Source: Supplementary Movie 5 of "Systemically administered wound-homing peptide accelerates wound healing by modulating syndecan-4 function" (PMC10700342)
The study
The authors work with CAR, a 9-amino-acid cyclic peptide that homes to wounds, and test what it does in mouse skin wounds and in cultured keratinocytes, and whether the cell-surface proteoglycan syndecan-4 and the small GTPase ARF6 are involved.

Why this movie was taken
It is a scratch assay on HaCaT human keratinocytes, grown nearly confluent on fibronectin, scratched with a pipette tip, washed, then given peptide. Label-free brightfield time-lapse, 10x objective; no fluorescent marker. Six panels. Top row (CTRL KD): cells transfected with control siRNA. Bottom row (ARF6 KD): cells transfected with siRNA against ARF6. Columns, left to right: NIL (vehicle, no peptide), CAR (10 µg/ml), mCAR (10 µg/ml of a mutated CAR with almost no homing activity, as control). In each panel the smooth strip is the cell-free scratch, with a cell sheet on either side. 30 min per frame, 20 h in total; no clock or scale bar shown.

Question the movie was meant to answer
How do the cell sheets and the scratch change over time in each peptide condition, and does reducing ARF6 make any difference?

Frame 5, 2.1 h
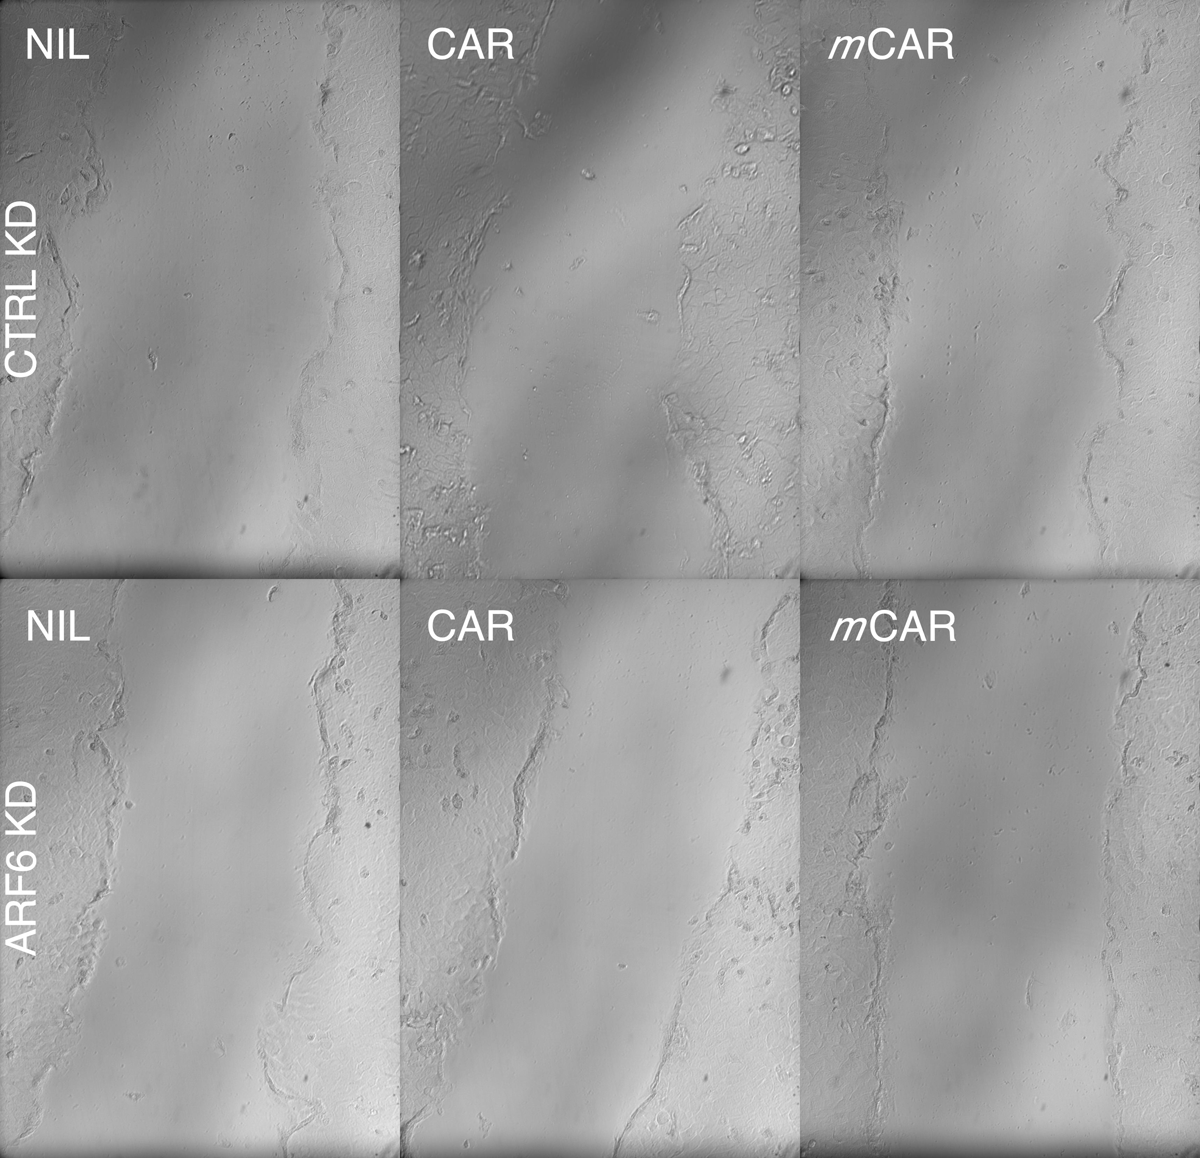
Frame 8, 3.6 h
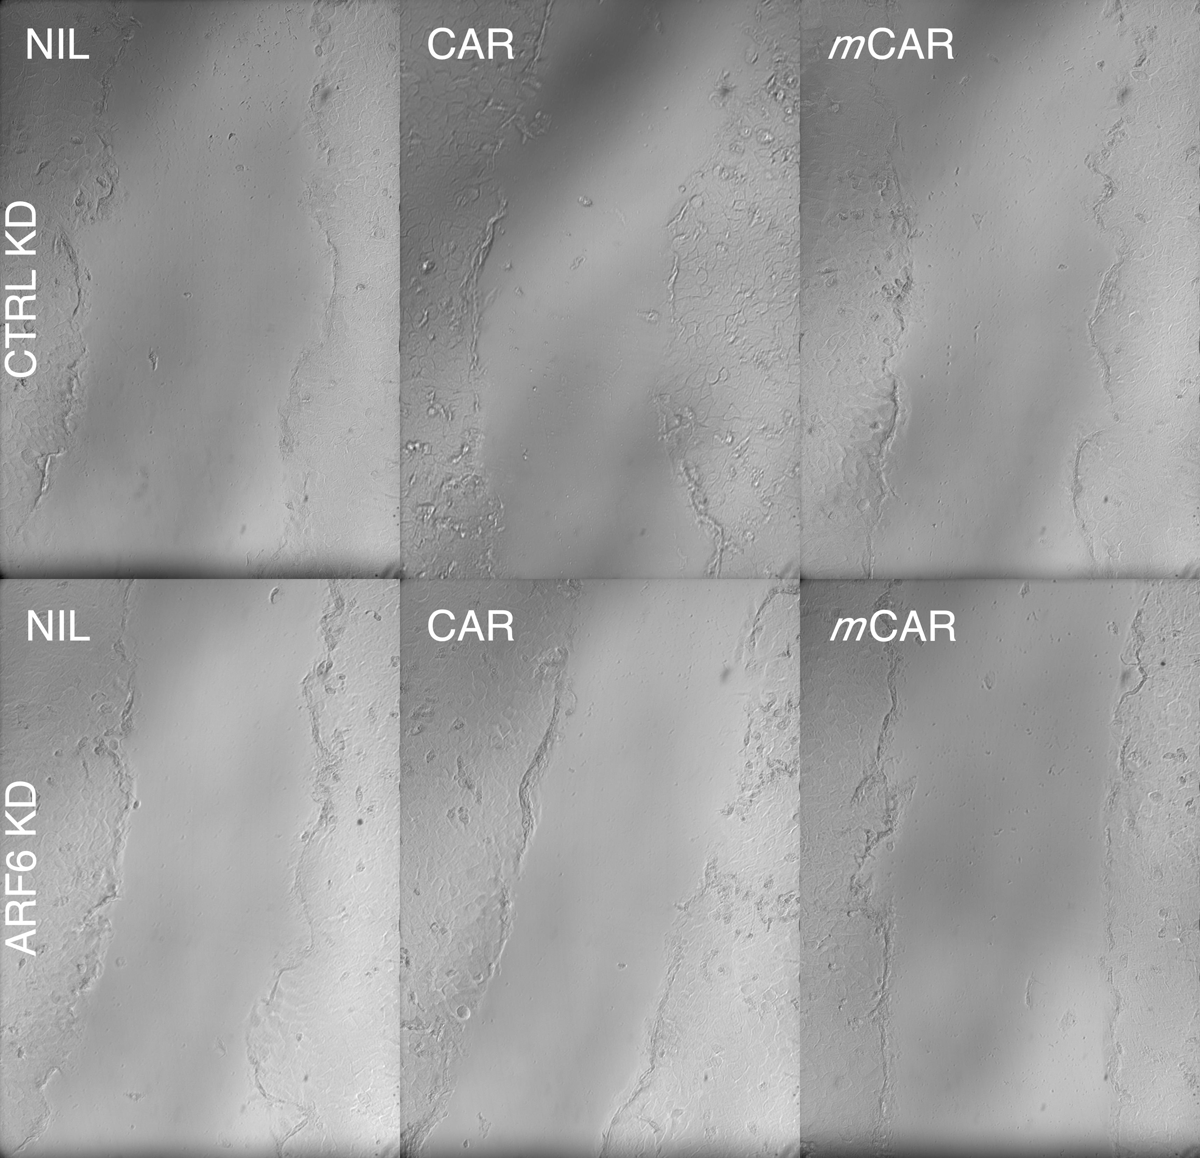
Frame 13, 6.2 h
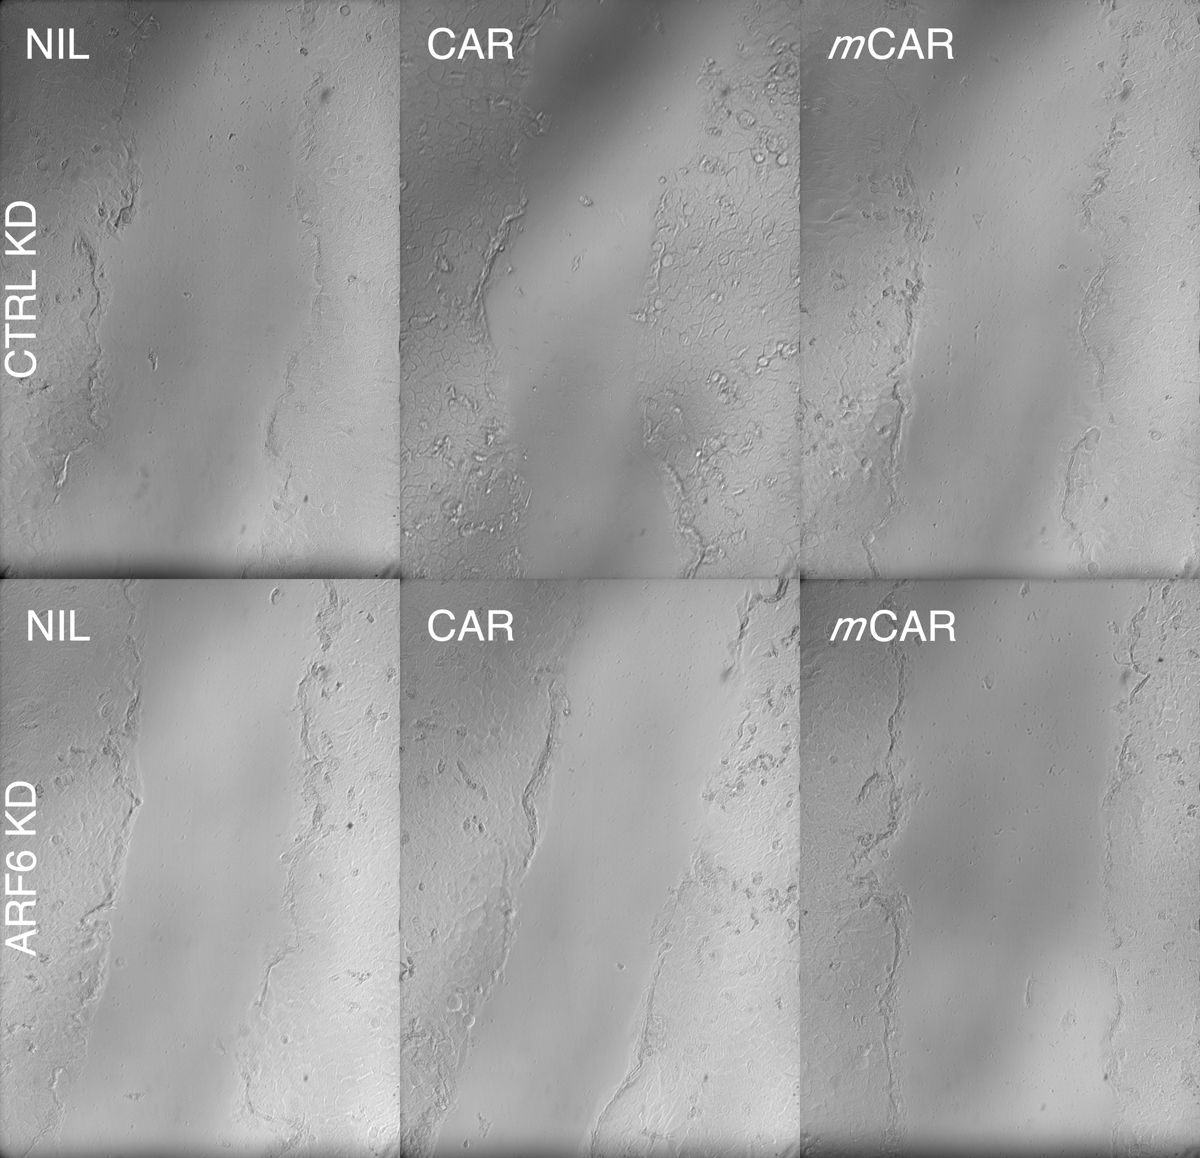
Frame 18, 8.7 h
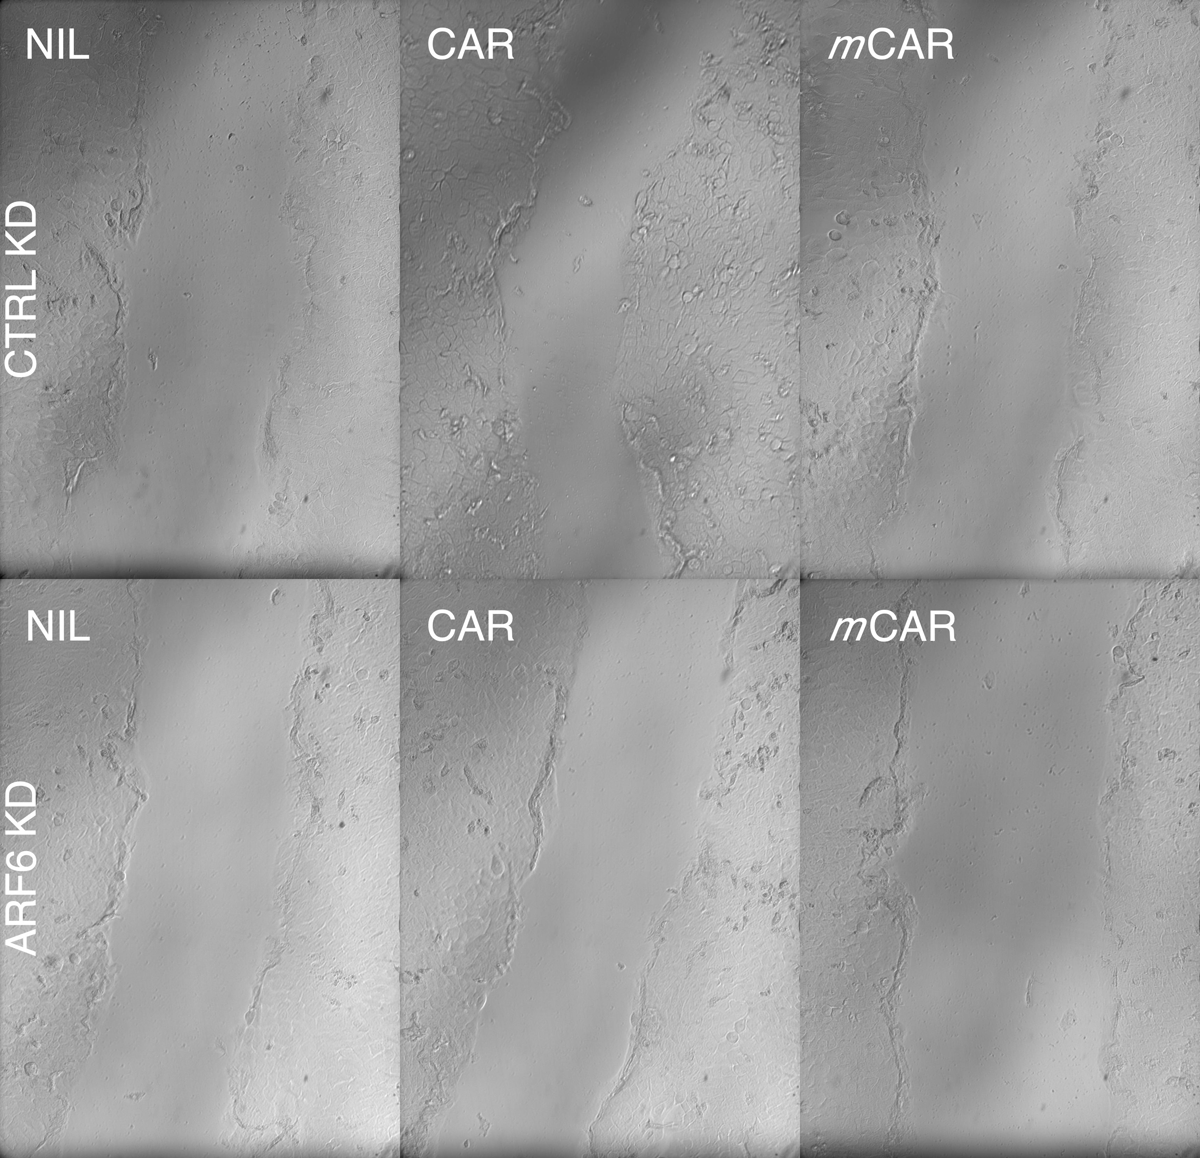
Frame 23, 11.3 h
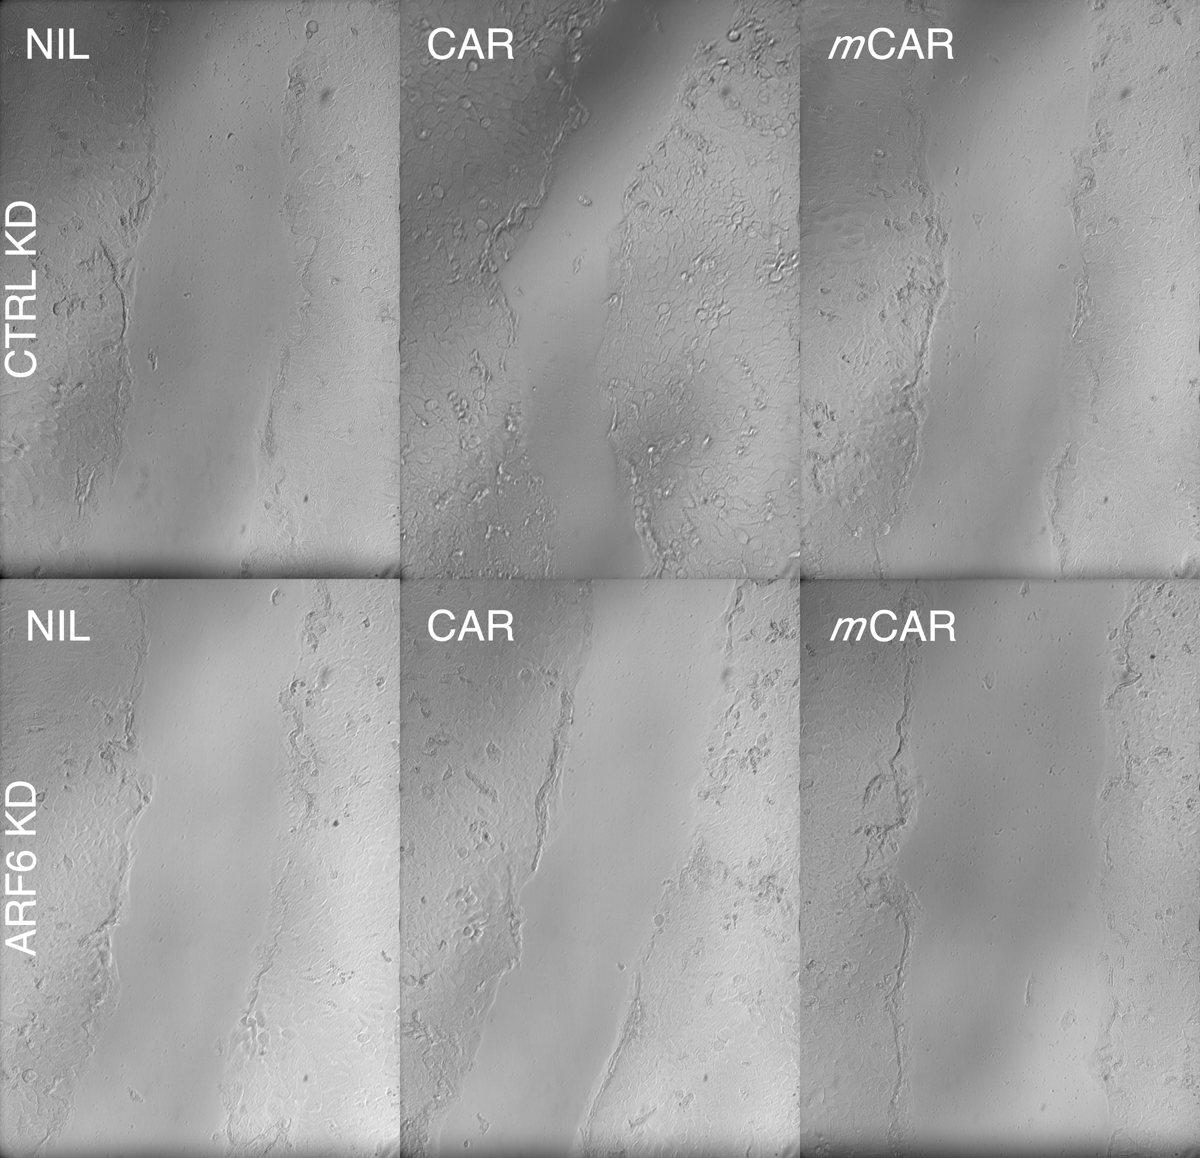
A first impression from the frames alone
ARF6 depletion changes the time course of closure more than its extent. Seen: without peptide, ARF6-depleted margins start at least as fast as controls, brake from about 3.6 h, then keep creeping through the last frames. Control vehicle margins run fast until about 8.7 h and then nearly stop. Both end with about half the gap left. Inference: ARF6 could set the speed of the main migratory phase and also help end it, for example through junction or integrin trafficking, so that its loss gives slow but prolonged motion. An endpoint measurement at 20 h would report little effect of the knockdown.

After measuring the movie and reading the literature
ARF6-depleted wound edges slow earlier in one experiment
In one film, skin-cell sheets with less ARF6 start crossing a scratch about as fast as control sheets but slow down sooner and then creep at a similar pace, though a head start of the knockdown wells or ordinary variation between fields could produce the same picture.

What cannot be tested comes first. The movie has one field per condition, one ARF6 siRNA and no rescue, and no scratch times are given. A cause cannot be assigned from it.

A keratinocyte sheet facing a scratch moves fast and then slows. The first reader saw ARF6-depleted vehicle sheets slow sooner than controls but creep longer, ending with the same gap. These are three claims.

Earlier braking is seen. Both vehicle wounds close at about 12-13 px/h between 1.5 and 3.6 h; then the control closes at 14.5 and the knockdown at 6.1 px/h (3.6-6.2 h), and 8.7 against 3.5 (6.2-8.7 h). Optical flow behind the edge agrees (12.3 against 5.5, 8.3 against 4.5), as do kymographs. Three of three knockdown fields are slower than their matched controls in both windows, though one pair includes a peptide-stimulated control.

Longer creep is not established. After 11 h vehicle edge rates overlap. Flow slightly favours the knockdown in vehicle but not consistently with mCAR, and the paper's late cell speeds are slightly lower in the knockdown. Equal extent holds for vehicle only: with mCAR the knockdown keeps 78% of its gap and the control 56%.

Several measurements weaken the genotype reading. Control mCAR also brakes at 3.6 h, from 14.6 to 9.2 px/h. Two of four unstimulated control fields in other experiments, both in S3, lose as large a share of their early rate as the knockdown fields do. Sliding the control vehicle curve by three hours lays the knockdown on it within 2.5 px, so a head start would look alike.

The paper holds part of this. It plots equal vehicle closure and marks no early or late vehicle difference, yet its S7c legend gives a whole-course vehicle difference, P=5.26e-13. Together these would point to the unplotted 5-15 h interval. But the S7c points look identical to late-phase Fig 7g, so this support is weak.

The nearest paper opened shows that Arf6-deficient keratinocytes close HGF-treated scratches late, at the endpoint. Only the timing without added growth factor is left as new. I put a true ARF6 effect on the fast phase at about 40%, a setup offset at 30%, field or batch variation at 27% and artefact at 3%. Integrins and junctions are untested here.

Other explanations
1) Clock or setup offset between control and KD wells (about 30%). FOR: sliding control NIL by 3.0 h lays ARF6 NIL on it with 2.5 px residual SD (10.8 unshifted; a constant 8.7 px width offset remains); against CTRL mCAR the best shift is 2.0 h, 2.6 px. KD NIL flow is highest in the first bin while control is still rising. Methods say positions were imaged within the same time course but give no scratching order or times. AGAINST: a 2-3 h lag is long; the mCAR pair fits only at the scan limit of 5 h with a 59 px offset; ARF6 CAR flow still rises at first (7.2 to 13.0), which does not look like an aged wound.

2) Field, density or batch variation (about 27%). FOR: the ratio of the 3.6-6.2 h rate to the 1.5-3.6 h rate, computed from a check, is 1.24 and 0.63 in S5 CTRL NIL and mCAR, and 0.45, 0.47, 0.35 in ARF6 NIL, CAR, mCAR; but outside S5 control NIL and mCAR give 0.68 and 1.65 (S1) and 0.33 and 0.27 (S3). Thus 2 of 4 control fields outside S5 brake at least as much as KD. Half-closure times are 5.1 and 4.6 h (S5 CTRL NIL, mCAR), 3.6, 4.1, 4.1 h (KD), 5.0 and 7.0 h (S1), 11.0 and 9.0 h (S3). AGAINST: within S5 all three KD ratios lie below both unstimulated controls.

3) Segmentation, drift or debris (about 3%): explains the false early widening and the endpoint spread between thresholds, not the bend seen in raw kymographs and flow.

4) Slowing because the gap is narrower: unlikely. ARF6 NIL brakes at about 171-162 px (3.1-4.1 h); control NIL crosses 178 to 153 px (5.1-7.2 h) at about 12 px/h (from a check widths).

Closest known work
Nearest opened: PMC5399375 (passages). Arf6-deficient mouse keratinocytes close HGF-stimulated scratches late, from 0 and 48 h images, with less ruffling. Same: keratinocytes, scratch, less movement without Arf6. Differs: HGF-driven, knockout, endpoint only. Left as new: only the timing, a slowdown at about 3.5-9 h without added growth factor, in one experiment.
PMC3605578 (passages): Arf6 knockdown in fibroblasts lowers alpha5beta1 in focal adhesions and stabilises adhesions. A possible mechanism, untested here; no sheet-closure kinetics.
PMC10700342: source paper, opened in passages.
PMC4326200 (Arf6 and E-cadherin internalisation) and PMC3599651 (cytohesin 2, Arf/Rac in epithelial migration): seen as search results only, not opened.

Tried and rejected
Neighbour-frame motion masks alone undercount edge cells at 0-1 h. Static-texture edges caught debris in the control panels (overlays); that method gave 61% vs 49% NIL closure, made control mCAR look like ARF6 NIL, and gave a slightly faster KD tail (about 2 vs 1 px/h), but its values were discarded as debris-contaminated. Phase correlation as a drift test locks onto the moving sheets. S1 CAR after closure makes the mask fail (525 px) and was not used. S3 SDC4 KD panels were measured for timing only. Positive control: CTRL CAR closes to about 6 px while CTRL NIL and mCAR stay above 110.

